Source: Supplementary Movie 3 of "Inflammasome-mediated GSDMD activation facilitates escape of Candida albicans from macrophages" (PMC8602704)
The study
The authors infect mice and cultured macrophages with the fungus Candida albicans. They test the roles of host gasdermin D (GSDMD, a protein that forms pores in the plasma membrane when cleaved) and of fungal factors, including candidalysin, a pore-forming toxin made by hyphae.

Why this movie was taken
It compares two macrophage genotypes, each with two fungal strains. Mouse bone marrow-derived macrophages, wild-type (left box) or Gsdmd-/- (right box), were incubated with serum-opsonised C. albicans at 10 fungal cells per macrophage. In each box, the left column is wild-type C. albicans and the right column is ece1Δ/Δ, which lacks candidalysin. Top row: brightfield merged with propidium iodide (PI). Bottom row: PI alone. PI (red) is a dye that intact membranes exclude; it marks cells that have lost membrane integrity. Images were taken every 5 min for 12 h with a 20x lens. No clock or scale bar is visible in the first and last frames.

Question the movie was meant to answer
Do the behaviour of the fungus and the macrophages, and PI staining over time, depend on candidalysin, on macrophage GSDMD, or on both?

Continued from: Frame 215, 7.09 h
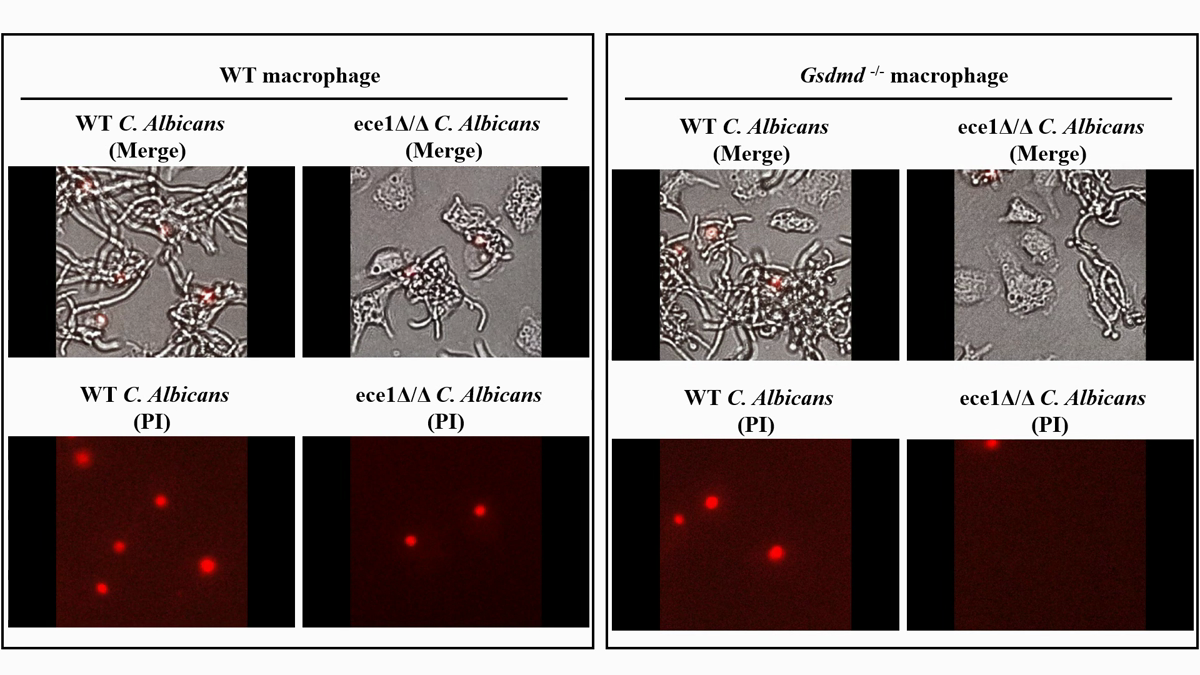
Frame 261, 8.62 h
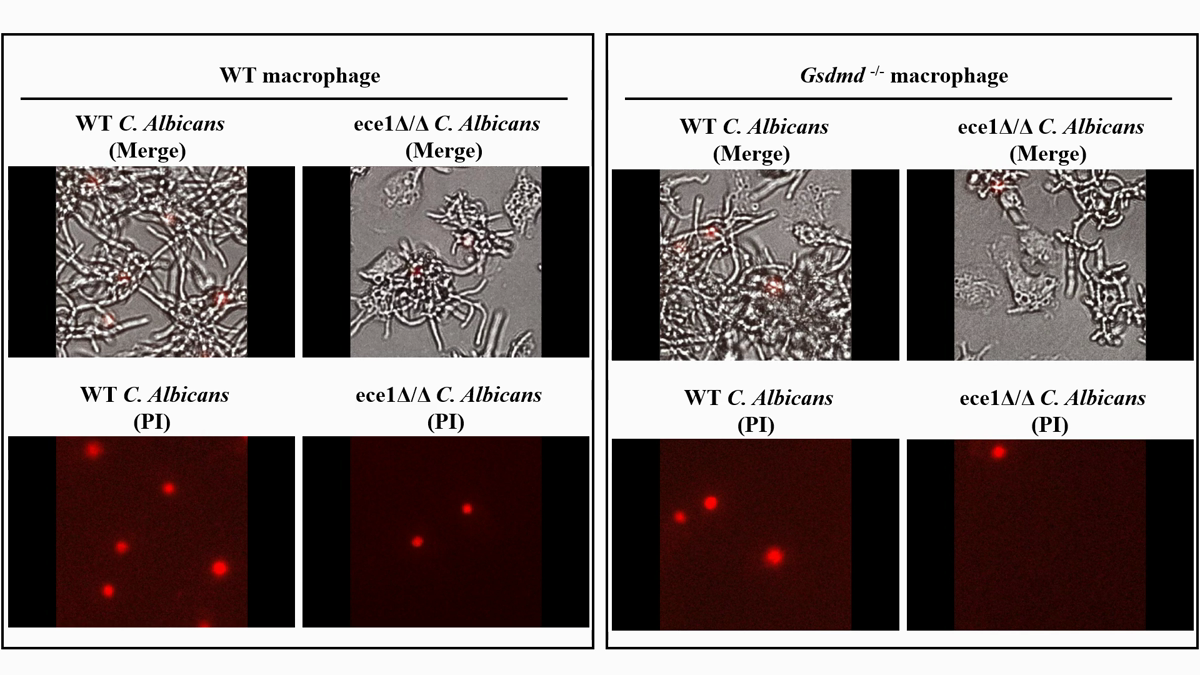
New PI uptake slows while fungal outgrowth continues, and the pause probably means different things in different pairings. With wild-type fungus, hyphae branch and fill the gaps between wild-type macrophages, leaving few intact cells to kill. The five PI-positive nuclei shift as the mesh grows, and a signal at the field edge brightens from haze to a compact spot late in the interval, probably one more death just at the border. In the *Gsdmd*-/- field, the hyphal mat thickens out of focus over the same three nuclei, yet macrophages at its margin still exclude PI.

With *ece1*Δ/Δ fungus, PI-negative macrophages are lost as well as kept. A wild-type macrophage attached to a dead neighbour gives way to filaments radiating out of it, with no PI of its own, while a vacuole-rich cell beside the main tangle stays intact as filaments crowd it. *Gsdmd*-/- cells keep reshaping as hyphae reach them, and one triangular cell is met by a hypha and shrinks against the edge tangle, still without PI. Hyphae can thus emerge from or overrun macrophages without a breach that PI reports. In other work, *ece1*Δ/Δ hyphae pierce macrophages as well as wild type does (PMC6189146).

The double-deficient edge signal moves into view as a compact nucleus within a hyphal tangle, as expected for that dead macrophage. Its route needs neither pore former and is perhaps mechanical.

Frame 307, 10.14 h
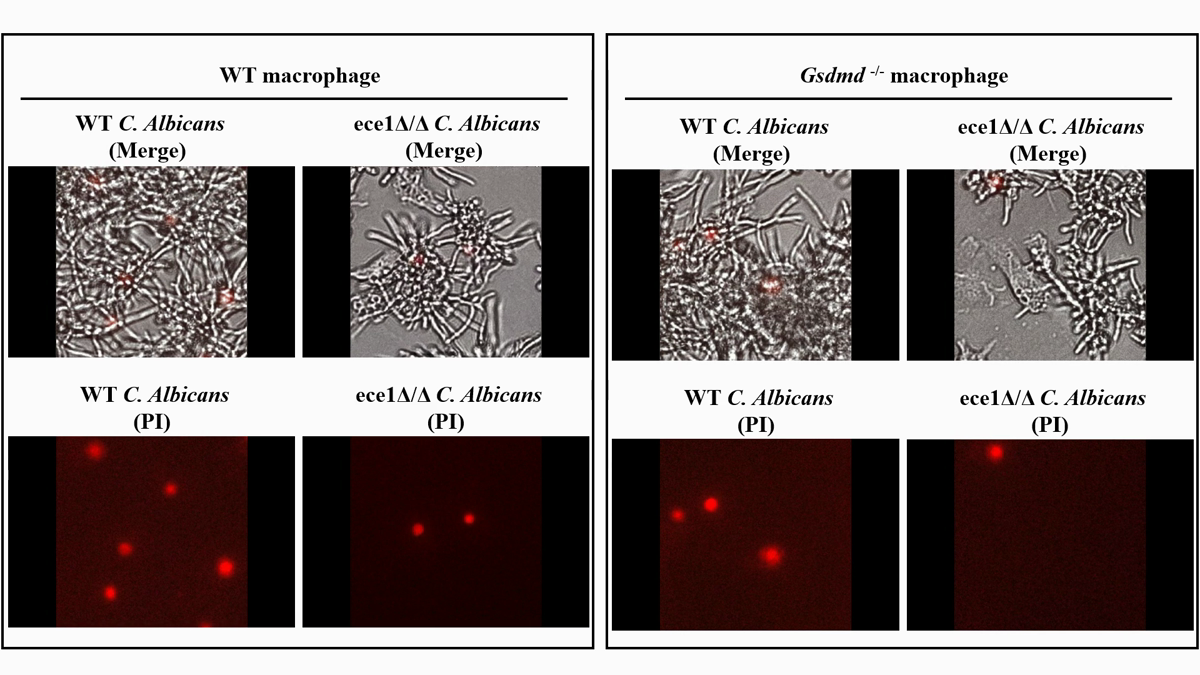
The fungus now overruns macrophages that never become PI-positive: no new nucleus takes up PI in any pairing, but intact cells keep disappearing. Nuclei already breached persist as compact spots, and the two in wild-type macrophages with *ece1*Δ/Δ shift slightly as filaments fan out around them, probably dead remains carried by growing hyphae. The hyphae themselves exclude PI and keep elongating, so macrophage death has not visibly harmed the fungus.

With wild-type fungus, the mesh closes most remaining gaps around wild-type macrophages. In the *Gsdmd*-/- field, the yeast-laden macrophage at the margin condenses into a bright clump as hyphae reach it and is then overgrown, still PI-negative; its thinner neighbours are lost from view as the mat advances.

*ece1*Δ/Δ filaments now form dense masses too. In the *Gsdmd*-/- field a hypha runs into the oval macrophage, which rounds up and shrinks onto the tip, either gripping or being speared by it, without PI. A thin spread neighbour keeps reshaping, and a vacuole-rich wild-type macrophage at the other tangle's edge is still there. This somewhat weakens sparse hyphae as the sole explanation for the few PI-positive cells, although local load still differs and cell numbers are small.

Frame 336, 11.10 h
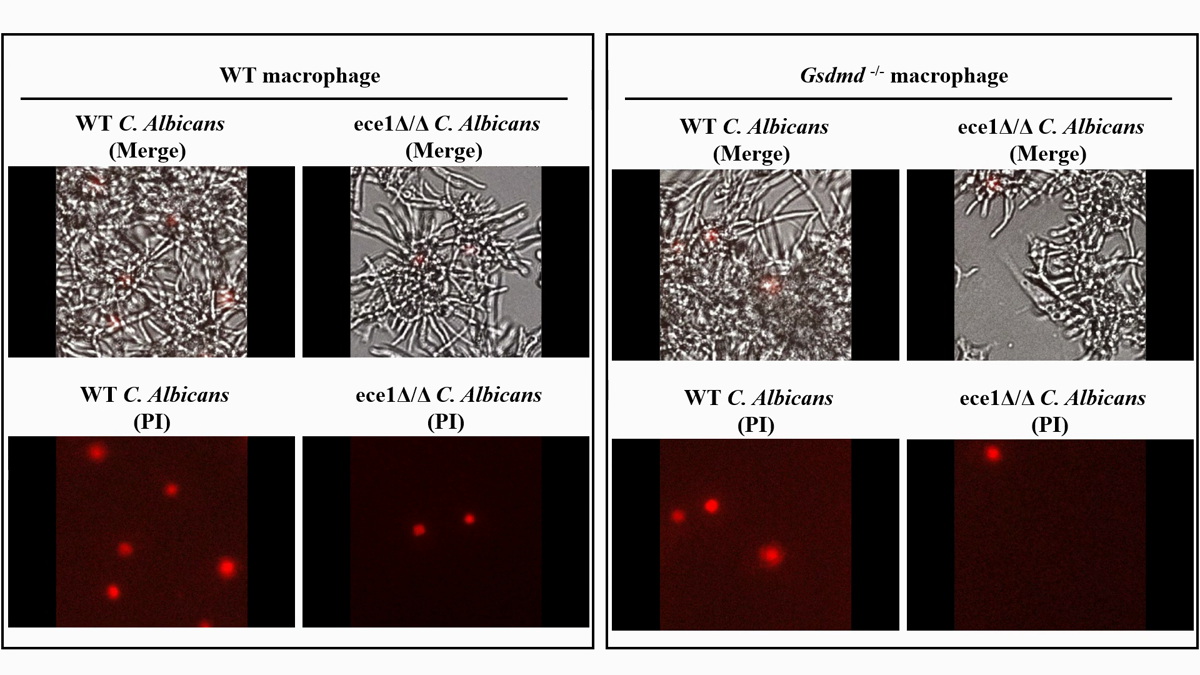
The last visible macrophages are pulling away or being overgrown, but none is seen to become permeable. In the *Gsdmd*-/- field with *ece1*Δ/Δ fungus, thin spread cells at the field edge withdraw over roughly the first two-thirds of the interval and clear the open ground, probably by crawling off. The filament that had lain within one of them stays behind, so fungus and host can part without detectable PI; non-lytic expulsion of *C. albicans* is known from other live imaging (PMC3430864). The remaining spread cell is drawn into a narrow spindle with a long process along the hyphal mass. It stays PI-negative, so it either still moves actively or is being pulled by growing filaments.

In wild-type macrophages with *ece1*Δ/Δ, filaments radiate further and cross the vacuole-rich cell, which shrinks to a granular patch beneath them but remains PI-negative. Evidence for survival there now rests on very few cells.

Wild-type hyphae thicken their mats over both genotypes, while nuclei already stained hold their PI. The flat PI count now partly reflects a shortage of visible macrophages, so it is weak evidence for resistance.

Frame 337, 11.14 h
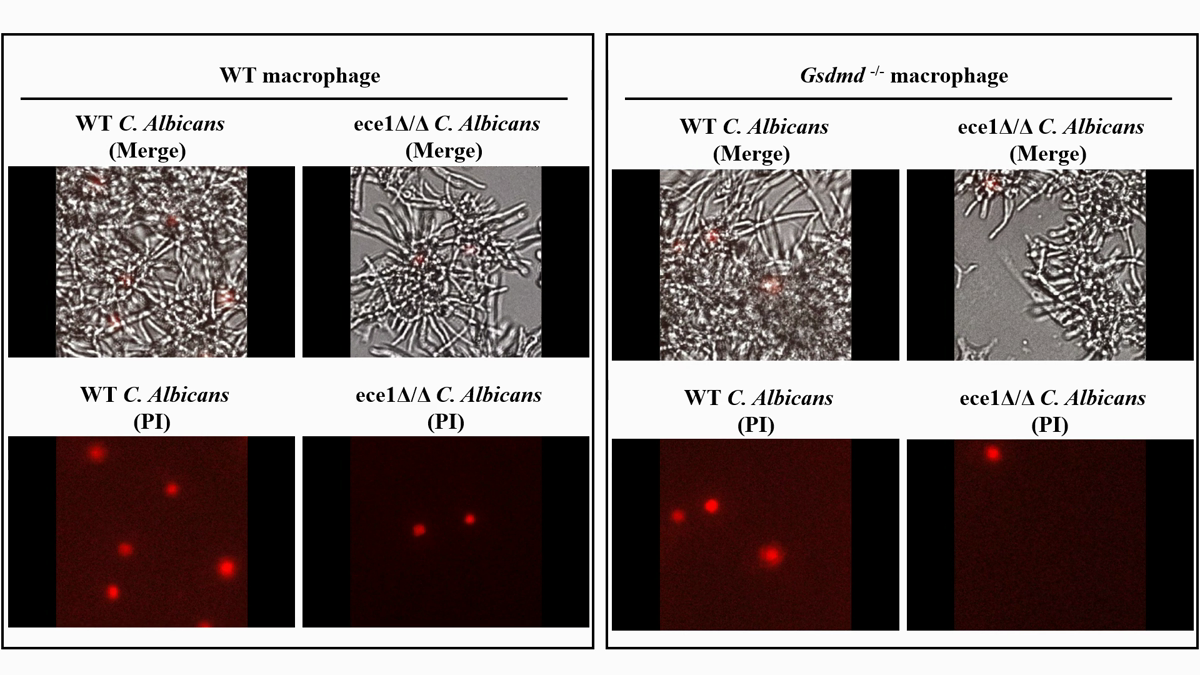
Little changes over what is probably one imaging step, except in the *Gsdmd*-/- field with *ece1*Δ/Δ fungus, where the spindle-shaped macrophage along the hyphal mass is still moving. Its body and the round bodies it carries slip further toward and under the hyphae, leaving a faint process across the open ground, while an out-of-focus hypha now projects across its lower end. Most neighbouring filaments barely shift, so active retraction is possible, but a pull or push by growing hyphae, or a move out of focus, is equally possible. The cell shows no PI, so this displacement is not accompanied by detectable membrane failure.

Elsewhere the hyphal mats keep their arrangement, and the stained nuclei hold their PI with no convincing new signal in any pairing. This step adds slight support for a PI-impermeant macrophage in the double-deficient pairing, but nothing that separates candidalysin from GSDMD.

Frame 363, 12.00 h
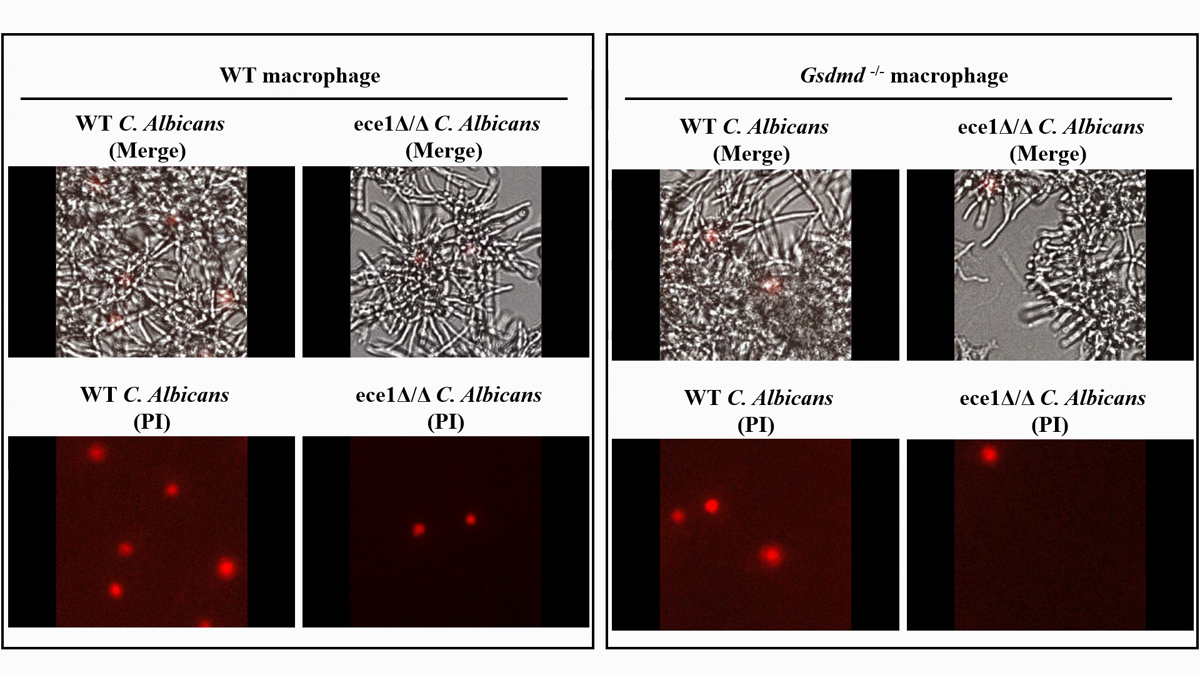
The fungus is still growing when the images last change, while PI reports no further macrophage breaches. In the *Gsdmd*-/- field with *ece1*Δ/Δ fungus, hyphae fan outward along the mass and a thin filament advances from the field edge into cleared ground. All of this comes before about 11.7 h; the stillness afterwards is a held closing image rather than arrested growth.

The spindle macrophage's body disappears beneath the hyphae, and its faint process stays largely in place as they crowd its base, so it may be an anchored remnant. A spiky, probably macrophage margin at the field edge excludes PI.

Stained nuclei keep their dye: about six with wild-type fungus on wild-type macrophages and three on *Gsdmd*-/-, against two and one with *ece1*Δ/Δ. Counting cells that left across the field edge, wild-type fungus breached at least seven and probably four. Fewer, later breaches without candidalysin in both genotypes suggest it promotes lysis partly independently of GSDMD. GSDMD's own contribution stays unresolved here, since cell numbers, fungal load and overgrowth all differ and several macrophages vanished without PI.

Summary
Macrophages and *C. albicans* compete here: macrophages engulf yeast, the yeast become hyphae, and hyphae outgrow or breach their hosts. All four pairings start PI-negative, with mostly yeast and a few germ tubes, clearest in the *ece1*Δ/Δ fields (0 h). The opening image is held for about 1 h, and filaments are long by 2 h, including in *ece1*Δ/Δ. Labelled times are approximate: each field shows only about 105 image changes, against about 144 expected for 12 h at 5 min. Wild-type fungus yields the first PI signal near 1.4 h in wild-type macrophages and 2.1 h in *Gsdmd*-/-. With *ece1*Δ/Δ, PI first appears at about 6.1 h in wild-type macrophages and 6.6 h in *Gsdmd*-/-. Breached cells shrink or balloon, and diffuse PI condenses into lasting nuclear signal. New PI uptake nearly stops after about 7 h, while hyphae overrun the remaining hosts, many without PI. By 12 h wild-type fungus covers nearly all ground in both genotypes, and *ece1*Δ/Δ leaves gaps, widest with *Gsdmd*-/-. The final PI-positive counts are about six, three, two and one: wild-type then *Gsdmd*-/- macrophages with wild-type fungus, then the same with *ece1*Δ/Δ.

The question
Partly: PI timing follows both factors, candidalysin more clearly in this movie. At 3.5 and 4.7 h only wild-type fungus has permeabilised macrophages, in both genotypes, and later *ece1*Δ/Δ fields have fewer PI-positive nuclei and less hyphal cover. GSDMD is not required, since *Gsdmd*-/- macrophages die early with wild-type fungus. Its loss goes with fewer breaches for each strain, and the double-deficient pairing is latest and least affected. The study's wider-field companion movie (wild-type fungus only, macrophage density similar by eye) supports a real GSDMD effect: PI-positive nuclei begin together, then reach about 42 against 17 after some 3.4 h of imaging and 70 against 39 near the end. This fits combined, partly independent contributions, as does other work in which candidalysin lyses macrophages largely without caspase-1 (PMC6189146). Single small fields, uneven fungal load and cells leaving view prevent proof. Neither factor is needed for hyphal formation. One double-deficient macrophage, followed from its fungus-packed state, is still breached, so a further route exists, perhaps mechanical.

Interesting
First, a filament-pierced wild-type macrophage with *ece1*Δ/Δ puts out a smooth PI-negative balloon (6.2 h) that fills with PI one imaging step or so later. Ion and water entry may precede a dye-sized breach. A *Gsdmd*-/- macrophage with wild-type fungus also balloons (2.2 h), so GSDMD is not needed for this shape. I am confident of both. Faster imaging with a calcium indicator, PI and osmoprotectants in both genotypes would test the cause.

Second, *ece1*Δ/Δ hyphae form a curved cage around a *Gsdmd*-/- macrophage whose granular body is still PI-negative inside it at 8.6 h. Macrophages can fold hyphae in other work (PMC8053999); here the cell may be bending them or merely be encircled. My confidence in the cage is moderate, in folding low. Membrane and actin labels in confocal stacks, with actin inhibition, would distinguish these.

Third, macrophages disappear without PI in all four pairings, for example one wild-type cell replaced by radiating *ece1*Δ/Δ filaments between 7.1 and 8.6 h, and thin *Gsdmd*-/- cells that withdraw after 10.14 h. Non-lytic hyphal exit, crawling away, burial or PI-negative death could each mislead PI counts. The disappearance is clear, the cause is not. Wider fields, labelled macrophages and caspase and LDH assays would resolve it.

